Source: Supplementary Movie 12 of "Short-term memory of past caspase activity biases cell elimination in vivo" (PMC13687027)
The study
The authors film the pupal notum, a single-layer epithelium on the back of the Drosophila thorax, and ask what decides whether a cell with active effector caspases dies or survives.

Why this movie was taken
To compare protein degradation by the proteasome between regions of the living notum, in a pulse-chase experiment. Pupae (about 16 h after pupal formation, no caspase manipulation) carry E-cad::mKate, which marks cell contours, and Proteoflux (hs-CL1::GFP), a live reporter of proteasome activity made under a heat-shock promoter. A single 37 °C heat shock (60 or 90 min) gives a pulse of reporter; the pupa is then dissected and imaged at once on a spinning-disc confocal with a 40x objective. Three panels: E-cad::mKate (left, grey), Proteoflux (middle, grey), merge (right; from the frames, E-cad appears green and Proteoflux magenta). Anterior is probably left, as in the paper's other notum movies. Local z-projection; printed clock 00:00 to 10:00 hr:min, about 5 min per frame. Scale bar length not known to us.

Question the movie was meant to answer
How does the Proteoflux signal behave over time after the pulse, and is it the same or different across regions of the tissue?

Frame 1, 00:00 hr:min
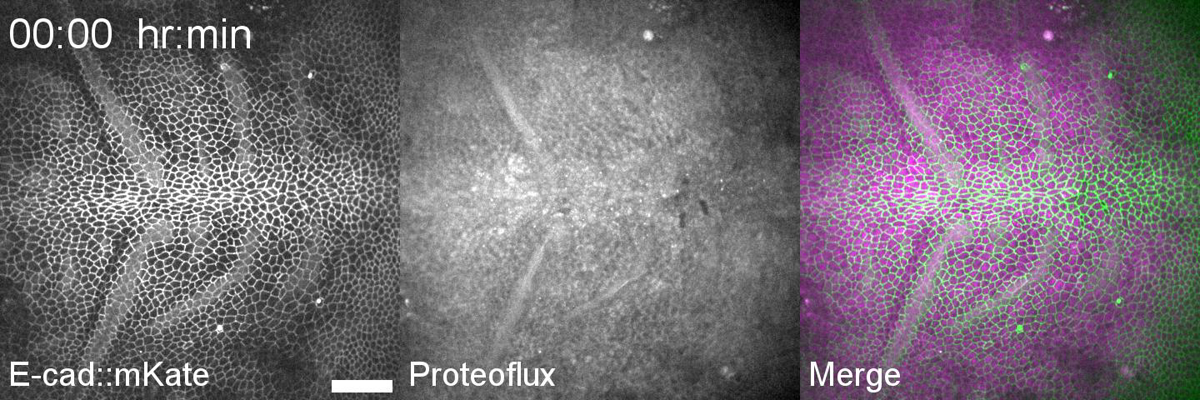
The notum is a single sheet of epithelial cells joined by E-cadherin junctions, which grows, rearranges and loses cells by caspase-dependent extrusion, notably along the midline. Every cell also clears ubiquitinated proteins through the proteasome. The CL1 degron sends GFP down that route, so after the heat-shock pulse Proteoflux should rise while leftover mRNA is translated and GFP matures, then fall as degradation dominates. Its level at any moment is synthesis minus destruction; proteasome activity is best read from the later decline, compared between regions relative to their starting levels.

Now the epithelium is intact, with continuous E-cad contours and a midline band of strongly outlined cells, many stretched along the probable anterior-posterior axis. Nearly all cells carry diffuse reporter, so the pulse worked broadly. Loading is uneven: cell clusters near the anterior midline are brighter, a few patches near the posterior midline are almost empty, and signal falls toward the posterior, where tissue curvature may contribute. These differences could reflect induction, cell depth or degradation, and one time point cannot separate them. The oblique bands visible in both channels are probably structures beneath the sheet, perhaps tracheae, and should be excluded when comparing epithelial regions.

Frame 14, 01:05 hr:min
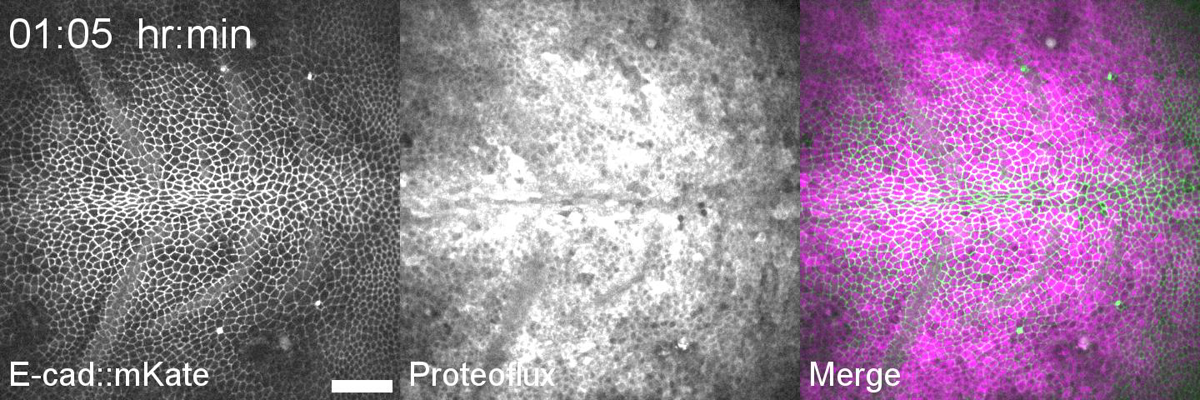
The epithelium is in its loading phase: synthesis and maturation of CL1::GFP outpace its destruction in most cells. Proteoflux is flat for about 10 min, climbs steeply from about 00:20 to 00:50, then slows. Translation of leftover heat-shock mRNA and delayed GFP fluorescence probably drive this rise, so proteasome activity cannot yet be read from a decline.

Accumulation is regional. The posterior flanks gain most, by about half, whereas anterolateral territories barely rise and the far posterior margin stays low. Along the midline a thin strip turns darker than its flanks although it began at least as bright, and the central midline has already levelled off near 00:55 while the flanks keep filling. Poor induction alone fits that poorly; faster degradation or an earlier end of synthesis fits better, with cell geometry still possible. Clipped brightness in the flanks hides part of the contrast. Reporter also outlines rounded dim centres in many cells, probably nuclei with less CL1::GFP than the cytoplasm.

The few near-empty patches stay dim beside filling neighbours, suggesting poor induction or very rapid clearance there. The oblique bands lose signal while the epithelium gains it, so their initial brightness was probably mostly not newly made reporter. E-cad contours remain continuous, so the sheet tolerated the heat shock.

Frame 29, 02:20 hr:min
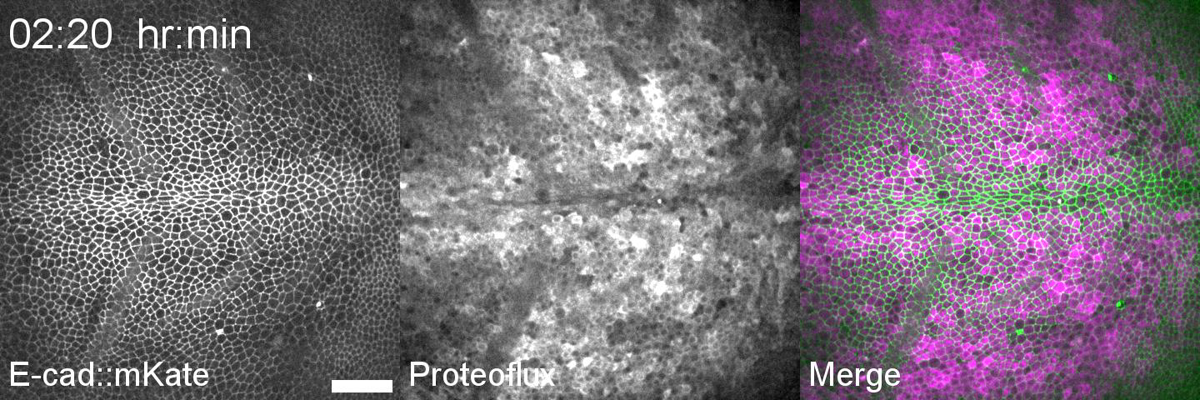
The notum passes from loading to net clearance of CL1::GFP, and the midline turns first. Central midline Proteoflux already peaked near 00:55 and the posterior midline near 01:10, while the flanks peak at about 01:15 to 01:20. By 01:40 the midline has lost a tenth or more of its peak and the flanks only a few per cent; after that every region falls steeply. Proteasomal destruction probably outpaces the waning translation of heat-shock mRNA. Photobleaching may add to the loss but would not easily produce this regional order.

The dark strip thus widens into a multi-cell band, most obvious posteriorly. Between 01:25 and 02:20 the midline loses a larger fraction of its signal than its flanks, even where the flanks were never clipped. The midline had loaded before dimming, so poor induction alone does not explain the band; faster turnover or an earlier end to synthesis could.

Within the flanks, strongly loaded cells stand out beside dim neighbours, some as bright cytoplasmic rings around dim nuclei, so starting load or turnover varies from cell to cell. A compact reporter spot appears at the posterior midline from about 01:45, and a bright E-cad dot lies beside it near 02:15; it could be a dying-cell fragment, but no extrusion can be assigned. The first few enlarged, rounded cells are probably entering mitosis. E-cad contours stay continuous, so the midline loss is not a loss of the epithelium.

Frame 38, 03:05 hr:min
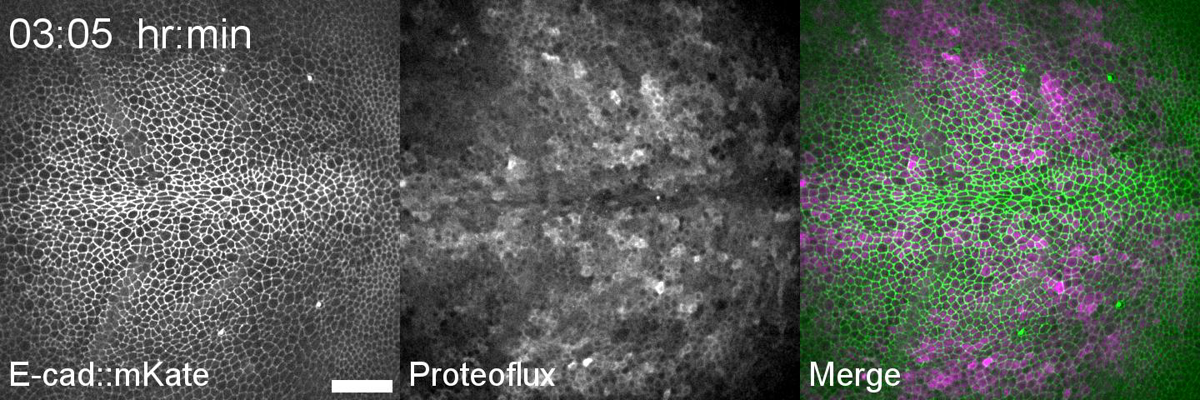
The notum is clearing CL1::GFP across the whole sheet: Proteoflux falls by about a third from 02:20 to 03:05, with no renewed loading. Degradation therefore probably outpaces residual synthesis in most cells, and since almost no flank signal is clipped now, its decline becomes readable.

Clearance keeps its regional pattern but does not sharpen it much. The midline band stays at about 70% of its flanks without clearly broadening. Midline, anterolateral and posterior flank cells now lose similar fractions, while central paramedian cells lose somewhat less. Much of the midline deficit was thus set earlier, which fits an earlier switch to net loss as well as faster turnover. Anterolateral territories are also dark on both sides, so low signal is not unique to the midline, and there a weaker starting load contributes.

Within the flanks, the same cell clusters remain brightest while fading, suggesting that much of the cell-to-cell mosaic is inherited from the initial load. The compact spot at the posterior midline stays at the display ceiling; it is possibly a dying-cell fragment or aggregated material.

The epithelium also starts to divide. Enlarged, rounded cells with dark interiors become frequent from about 02:30 across the sheet, smaller cells appear among them, and cell number begins to rise, so a wave of mitotic rounding and division is probably starting. E-cad contours persist where reporter is lost, arguing against tissue loss or gross defocus.

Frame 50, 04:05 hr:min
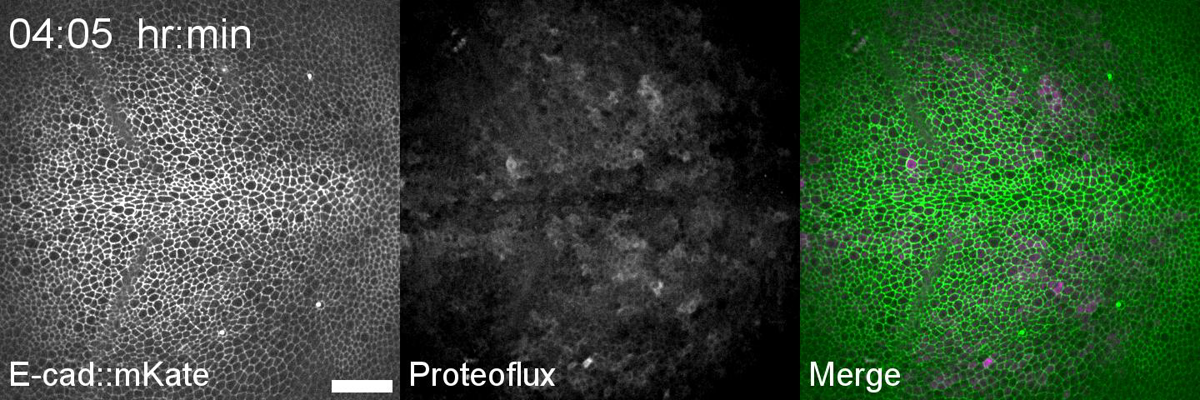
The notum continues to empty its pulse of CL1::GFP, and by 04:05 most cells hold only a small residue. Proteoflux drops markedly through about 03:45, then more slowly, as expected if the proteasome is working on a shrinking pool with little new synthesis.

The midline and anterolateral territories approach background first, while posterior paramedian flanks still carry reporter. The absolute gap between midline and flanks is shrinking because all regions are nearing the floor; this does not measure turnover, and fractional loss must be taken over background.

Cells also differ locally. A small group beside the anterior midline keeps its reporter comparatively well, whereas some equally conspicuous flank cells fade almost to their neighbours' level, so starting load alone probably does not explain the mosaic. The compact posterior midline spot dims from about 03:10 and is gone by 03:35, as if a cell fragment were cleared or left the imaged layer.

The epithelium is meanwhile in a division wave. Enlarged, rounded cells are scattered through midline and flanks alike, small daughters crowd between them, and cell number rises by about a fifth within this hour. Division would share reporter between daughters without removing it from the tissue, and the tissue-wide fall began before the wave, so division does not account for the clearance. E-cad contours stay sharp, so the epithelium remains intact and in focus.

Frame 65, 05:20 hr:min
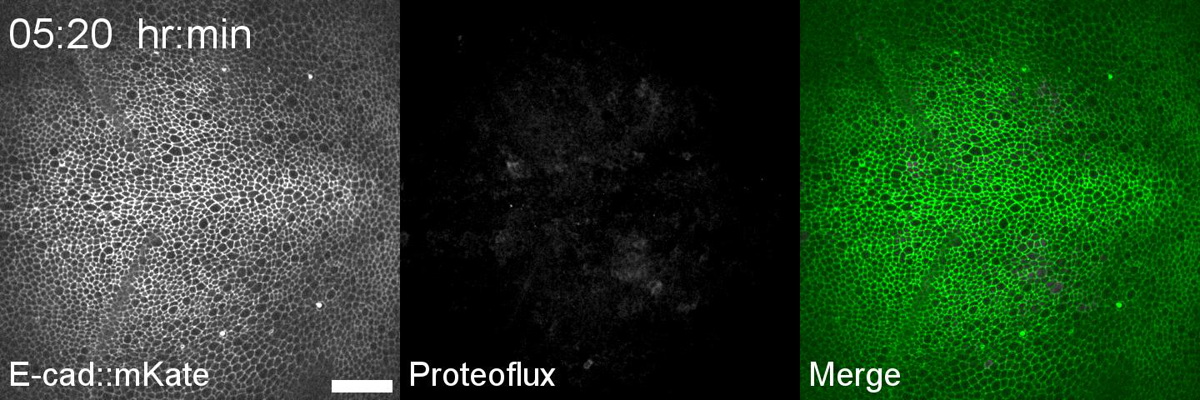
The notum is finishing its chase: the proteasome has probably removed most of the remaining CL1::GFP, and Proteoflux sinks gradually from 04:05 to 05:20 with no new loading. The cytoplasmic rings around dim nuclei mostly dissolve into the background as the pool empties.

The midline, especially its posterior part, goes almost black by about 04:55, while the paramedian flanks keep a faint haze. That order preserves the earlier pattern, but the midline is now at the display floor, so its later kinetics cannot be read; the decline between about 01:20 and 04:05 is the better window for comparing regions.

Retention stays local. The small group beside the anterior midline and a posterior paramedian cluster on one flank are the last clear holders, whereas the bright patch on the opposite flank fades nearly to its neighbours. Slower turnover or a larger starting load could explain this. Tiny specks near the midline change position between frames, so they are weak evidence for any cellular event.

The division wave passes through its middle: enlarged, rounded cells stay abundant across midline and flanks while small daughter-sized cells become the majority, so that cell number keeps climbing and typical apical area has nearly halved since the start. E-cad contours persist, so reporter loss still does not mean cell loss.

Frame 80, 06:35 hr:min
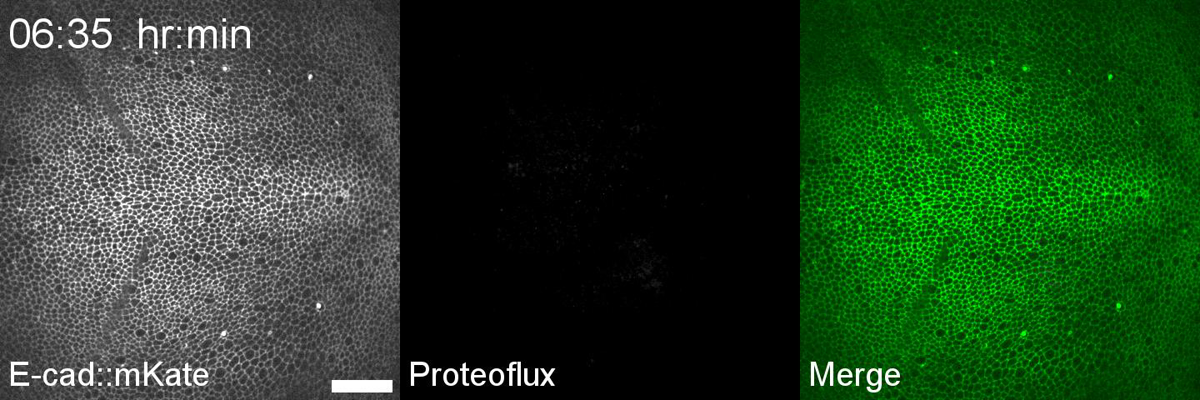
The notum has nearly finished destroying its CL1::GFP pulse: Proteoflux sinks from a faint haze at 05:20 to almost the display floor by 06:35, with no tissue-wide reloading. The flank haze breaks up by about 06:00, leaving the larger posterior paramedian cluster and the small group beside the anterior midline as the last holders. Both keep fading at a similar pace, so their reporter remains degradable, although bleaching may contribute. Their persistence could reflect slower turnover or larger initial load.

One compact spot at the posterior midline brightens from about 06:05, stays bright to 06:25 and is very dim by 06:35. A bright body lies at the same place in the E-cad channel, against a rounded cell, so it could be a dying-cell fragment or passing debris; no extrusion can be assigned to it.

The division wave runs out. The enlarged, rounded cells still common at 05:20 become few, outlines become smaller and more uniform, and cell number levels off at about 1.8 times its starting value by 06:30. Most cells have therefore probably divided once, each splitting its apical area between two daughters. Division would share reporter between daughters, but would not by itself remove it from the tissue.

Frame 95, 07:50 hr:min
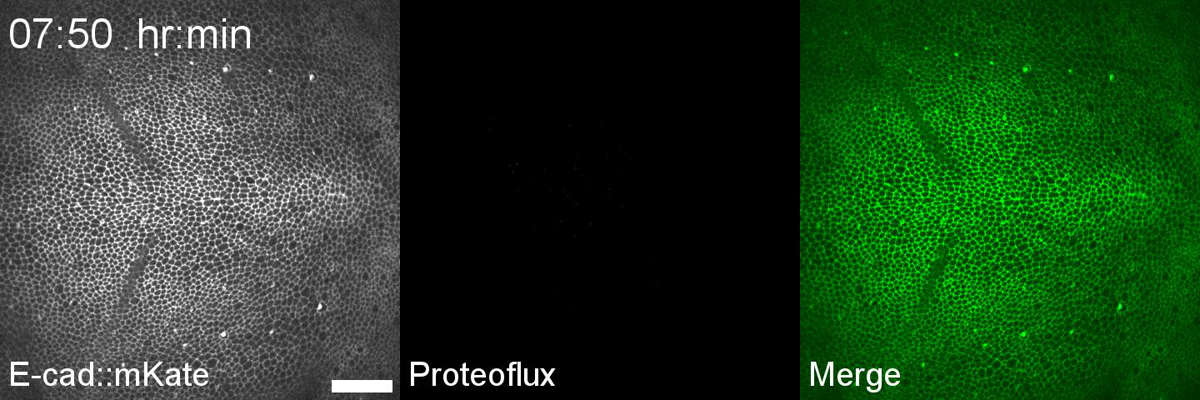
The notum has essentially completed its chase: CL1::GFP is now at or below the display floor in nearly every cell, with no sign of renewed synthesis. The last two holders, the posterior paramedian cluster and the smaller group beside the anterior midline, thin through 07:10 and leave only traces by about 07:25. A few specks persist around the anterior midline. Even the slowest-clearing cells therefore lost their visible reporter, which argues against a large stable pool there, although bleaching may contribute. The darkness no longer informs on regional proteasome activity; black means spent reporter, not a measured rate.

The epithelium stays continuous while remodelling. Cell number no longer rises and enlarged, rounded cells become scarce, so the division wave is over apart from stragglers. Near the anterior midline, bright E-cad convergences appear between about 06:45 and 07:15, and a star-shaped one forms at the posterior midline near 07:00, probably where junctions shrink during neighbour exchange or apical constriction; no extrusion can be confirmed. Paired bright lateral E-cad spots persist on both sides, probably sensory-organ cells.

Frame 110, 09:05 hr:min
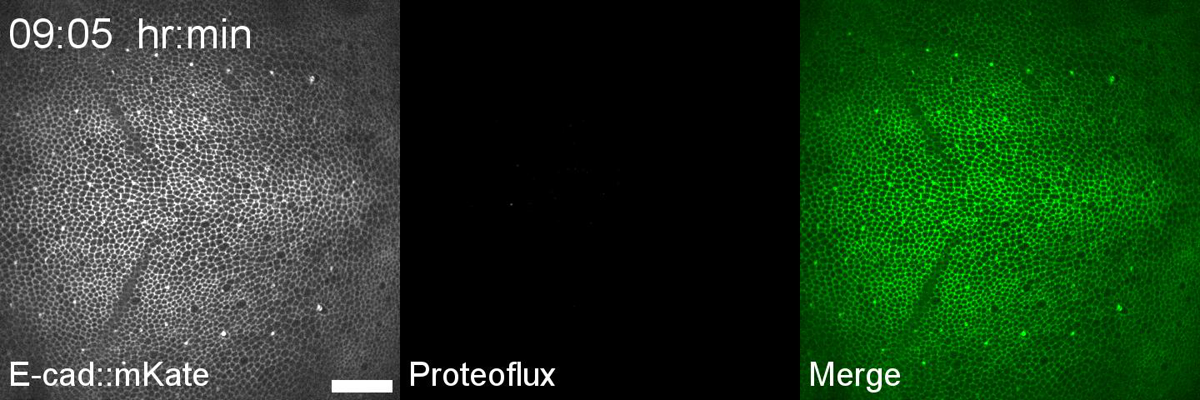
The notum's CL1::GFP pulse is spent: Proteoflux stays at the display floor throughout 07:50 to 09:05, without regional reloading. Only tiny specks remain around the midline. One shows at 08:40 and 08:50 but not at 09:05, so these are more likely debris or local fragments than a surviving cytoplasmic pool. Proteasomes are presumably still active but have no visible substrate left to report on.

The epithelium keeps remodelling. A bright E-cad streak at the posterior midline, clear until about 08:15, weakens from 08:30 and merges into the ordinary cell mesh by 09:05, probably as shortened junctions or constricted cells resolve. Neighbour exchange or extrusion could do this, and neither can be assigned. Isolated enlarged, rounded cells continue to appear, but cell number and cell size stay steady, so these are sparse late divisions after the wave, with any cell loss too small to show in the total. Small E-cad foci become more noticeable in the anterior and lateral notum, possibly developing sensory organs with constricted apices.

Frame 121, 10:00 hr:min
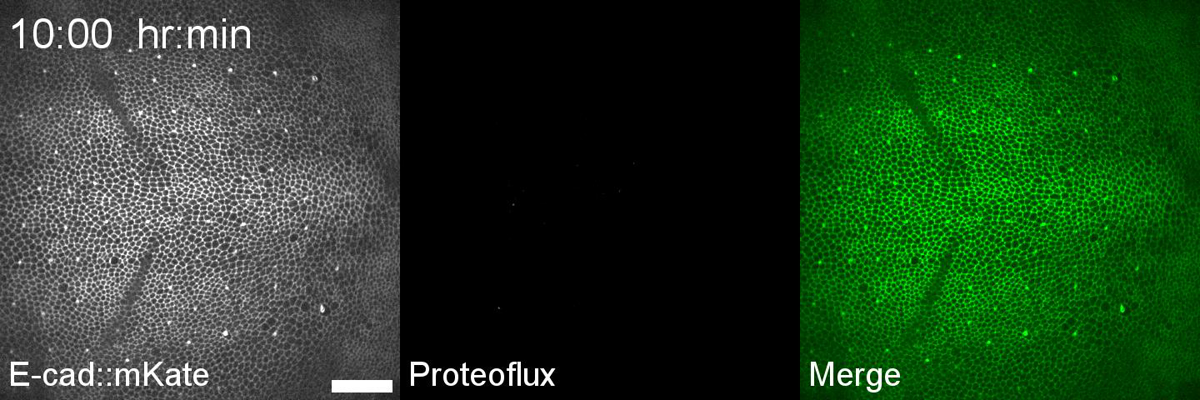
The notum ends the chase with no visible CL1::GFP pool: Proteoflux stays at the display floor from 09:05 to 10:00, with no reloading in any region. Most remaining specks flicker, though one beside the anterior midline persists, perhaps a tiny undegraded remnant or debris.

The epithelium remains intact and active. Scattered enlarged, rounded cells appear and disappear, consistent with sparse divisions, while small E-cad foci stand out more clearly in spaced rows on both sides. This strengthens the sensory-organ reading, since the bristle pattern is known to emerge between about 8 and 18 h after pupariation (PMC4958321).

Over the whole movie, the tissue loads until about 01:15, with the midline peaking 10 to 25 min before its flanks, then clears unevenly. The central and posterior midline falls to half its peak at about 02:40, anterolateral cells at about 02:50 and most flanks at about 03:00 or slightly later. The midline's lead is made mainly before about 02:20; later fractional losses are closer, especially posteriorly. Faster proteasomal turnover at the midline is plausible, but an earlier end of synthesis, unequal loading and early clipping are not excluded. Any link to caspase-dependent death is not tested here.

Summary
Notum cells translate a brief heat-shock pulse of CL1::GFP and then destroy it, probably through the proteasome, so Proteoflux reports synthesis minus degradation. From 00:00 to about 01:15 the reporter accumulates, unevenly between cells, probably from leftover mRNA and GFP maturation. The midline starts as bright as its flanks but peaks earlier, at about 00:55 to 01:10 against 01:15 to 01:20, and forms a multi-cell dark band by 02:20. Anterolateral cells load little and dim early, while paramedian and posterior flanks retain reporter longer. By 04:05 most cells hold little, and by 05:20 only a faint flank haze and a few clusters remain. The last clusters leave only traces by about 07:25, and no region reloads before 10:00. Throughout, E-cad contours stay continuous, so reporter loss is not tissue loss. Meanwhile a wave of probable division sweeps the sheet from about 02:15 to 06:30: cell number rises about 1.8-fold, apical area nearly halves, and the stretched midline cells become more compact. Small E-cad foci multiply by 10:00.

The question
Proteoflux rises, peaks, then decays to the display floor, and it differs between regions. The midline gains less, turns to loss first and falls to half its peak at about 02:40, against about 02:50 anterolaterally and 03:00 to 03:10 in most flanks. The midline loses the larger fraction per hour between about 01:25 and 02:25; afterwards the difference is small, lasting longer centrally than posteriorly. The movie answers the question partly. The midline loaded as well as its flanks at first, which argues against poor induction alone and fits faster turnover, an earlier end of synthesis, or both. Clipped early signal, a raised display floor late and bleaching prevent exact rates; background-subtracted raw data, mainly from 01:20 to 04:05, are needed. Cell division shares reporter between daughters but starts after the decline, so it does not explain it. GFP-CL1 can also be removed by autophagy, at least in a fungus (PMC4264638), so a proteasome-inhibitor control matters. After about 07:30 darkness is uninformative. Caspase outcome is not tested, although the study's unmanipulated notum movie shows the caspase sensor brightest along this same midline.

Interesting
First, nearly every cell seems to divide once between about 02:15 and 06:30, with the fastest rise in cell number around 04:00 to 04:40. In the study's unheated notum movie, also begun at about 16 h, cells are already small with bristle foci, and the last rounding fades within about two hours. Heat shock might have delayed and partly synchronised the divisions, or this pupa was simply younger. I am confident of division, unsure of the cause of its timing. Test: film a histone marker in staged siblings with and without heat shock.

Second, neighbouring flank cells differ strongly in reporter at 02:20, and a few clusters hold it until 05:20 or later. This could reflect uneven induction, shared lineage or slower turnover. The mosaic is certain, its cause is not. Test: track single cells, compare fractional decay with a co-induced stable fluorescent protein, and add a proteasome inhibitor.

Third, strong E-cad foci are few at 00:00 but form spaced rows by 10:00, probably sensory-organ cells with small apices; similar foci persist in rows in the unheated movie. I am fairly confident. Test: add a neuralized reporter, and ask whether these lineages clear Proteoflux differently from their epidermal neighbours.

